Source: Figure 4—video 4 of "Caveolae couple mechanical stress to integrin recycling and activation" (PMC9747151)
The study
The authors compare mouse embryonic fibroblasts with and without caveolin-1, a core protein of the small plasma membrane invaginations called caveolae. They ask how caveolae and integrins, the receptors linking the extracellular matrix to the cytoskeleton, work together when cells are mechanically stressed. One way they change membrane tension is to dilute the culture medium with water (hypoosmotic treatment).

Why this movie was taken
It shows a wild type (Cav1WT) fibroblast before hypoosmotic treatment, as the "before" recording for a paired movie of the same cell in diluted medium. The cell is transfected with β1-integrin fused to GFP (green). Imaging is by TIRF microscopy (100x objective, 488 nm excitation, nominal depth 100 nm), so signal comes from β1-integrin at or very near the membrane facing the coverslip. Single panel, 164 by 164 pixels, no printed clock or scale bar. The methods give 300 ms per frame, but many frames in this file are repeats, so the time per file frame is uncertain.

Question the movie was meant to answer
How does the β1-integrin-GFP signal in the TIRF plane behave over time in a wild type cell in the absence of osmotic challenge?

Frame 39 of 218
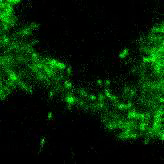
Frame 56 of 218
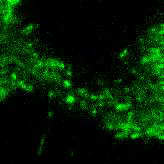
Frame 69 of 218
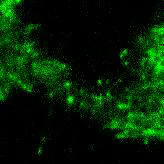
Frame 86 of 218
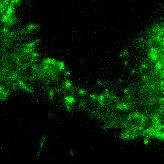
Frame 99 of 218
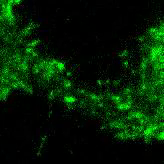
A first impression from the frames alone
The recurring bar and the recurring dark gap may be one structure: an arc of β1-integrin around a fixed dim centre. Seen in frames: the notes treat the recurring bar and the later dark gap separately, but they lie together. A rim above or beside a darker spot at about the same place is suggested at 62-68, curves at 86-87 and 99, is clear at 160-166, is a cap at 173-179 and a bordering band at 193-197. Inference: the bar may be the visible sector of an incomplete ring. Candidates are a small dome of ventral membrane lifted off the glass with its contact rim enriched or better illuminated, a large vesicle or rigid structure pressing near the membrane, or a podosome-like or clathrin-plaque-like zone that excludes integrin. A dome that opens and closes would be a plausible place to look for membrane tension effects. Caveat: the straight edges at 39-68 follow compression blocks, so the curved later frames carry most of the weight.

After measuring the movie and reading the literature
A fixed, half-closed rim around a dim spot
In one unstressed fibroblast, the integrin signal near the lower cell edge keeps one dim spot bordered by a bright arc in all 51 distinct images, but 16 of 44 dim spots in the same cell are equally constant and scrambled texture gives equally good "rings", so it is most simply a gap between bright patches rather than a proven membrane dome.

The first reader proposed that a recurring bright bar and a later dark gap near the lower cell margin are one structure: an arc of beta1-integrin around a fixed dim centre, perhaps a membrane dome that opens and closes. What the structure is cannot be tested here: there is one marker, compressed video and one example. The checks that could be run speak against it being special.

The static description holds. The file has 51 distinct images. The averaged signal rises from 61 at the centre to about 107 at 6-8 pixels, and the rim is brighter than the centre in 51 of 51 images. Interleaved halves and five time bins place the centre within 3-4 pixels. The bar and gap therefore lie together throughout. The rim is a C, nearly absent on the left.

That constancy is ordinary in this cell: 16 of 44 dim spots are rimmed in all 51 images and 9 of 44 score as high. It is the most enclosed spot by the strictest score, yet scrambled textures with matched spectrum and brightness equal it in 23-77% of runs by absolute contrast and 58-97% by relative contrast, depending on the patch. Five of five other beta1 movies contain persistent enclosed dim spots; the seven inspected look like plain gaps.

Opening and closing is not supported. Centre and arc do not significantly alternate, although the coefficient sits at the edge of the null. The centre does darken slowly, more than most places, but the lower rim fades with it. The arc's left end and top outer edge fall on compression block borders; the dim interior is not explained that way. In the paired hypoosmotic recording the arc is not recognisable and the registered place scores low; a weak spot several pixels away is what 6.6% of random windows would give.

The best-supported reading is a stable gap between neighbouring bright integrin patches; that these are adhesions is inferred. A podosome-like ring remains possible: fibroblasts on RGD membranes make integrin-beta3 rings of similar size (PMC7070051). A dome is less likely: substrate-side dilations are described on return from hypoosmotic medium (PMC4490354), and this cell was unchallenged.

The source paper calls wild type integrin structures stable and largely immobile. Figures 4, 4-supplement 1, 7, 7-supplement 1 and 8 show no such arc. The observation agrees with the paper's description and establishes nothing new. A membrane dye, interference reflection and actin label on uncompressed data would decide it.

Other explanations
1) Podosome-like or other ring-shaped integrin adhesion (about 10%). For: fixed centre, rim radius about 7 px; if pixels are about 160 nm (16 um camera pixel / 100x; inference, no scale bar) the diameter is about 2.2 um, near the 0.5-2 um stated for podosomes. Against: 1 example, open on one side, no actin marker, not unusual against matched texture; embryonic fibroblasts normally form focal adhesions.
2) Ventral membrane dome, or vesicle/rigid body near the membrane (about 8%). For: lifted membrane would darken in TIRF (established optics); slow darkening of the centre. Against: no significant opening/closing; rim not closed; the dilations described in the literature form on return from hypo- to iso-osmotic medium, whereas this cell was unchallenged. Absence of the arc in v6 does not separate rivals, because the whole cell changed shape there.
3) Codec artefact as the whole cause (about 5%). For: it nearly fills one 16 x 16 block (x 128-144, y 112-128), two outer edges step there, and in this movie the ring score was on average higher near block centres. Against: flat block profile, smooth interior.
4) Clathrin/reticular-adhesion zone lacking beta1 (about 2%). Ring shapes exist among such adhesions; untested here.

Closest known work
Nearest opened: PMC7070051 (passages), integrin-beta3 rings around actin cores in fibroblasts on RGD membranes: same rim-and-dim-centre form and similar size; differs in integrin, fluid substrate and a marked core. PMC4490354 (passages): micron-scale vacuole-like dilations at the substrate after osmotic change, also in caveolin-1 knockout cells; different trigger and membrane marker. PMC3206032 (passages): integrin waves following ventral actin in MEFs; those travel, this stays; alphaV not beta1. PMC10920918 (passages): non-canonical integrin adhesions may be rings; other integrin and markers. PMC9747151 (source): stable beta1 structures, no ring in passages or figures viewed. Listings only, not opened: PMC10225744, PMC9944300, PMC9462884. Left as new: nothing established; only that one low-beta1 spot with an incomplete rim held its place in one unchallenged cell.

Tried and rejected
Centre-versus-arc alternation: not significant. 51-of-51 persistence as evidence of a special structure: rejected, 16 of 44 dim spots share it. First surrogate test on patches with dark background discarded as inflated by near-zero centres; repeated inside the cell and without patch edges, with the spread of results reported. Codec as full cause: block profile flat, although the ring score did favour block centres; only 18 blocks. v6 match as a repeat: rejected, low scores at the predicted place.

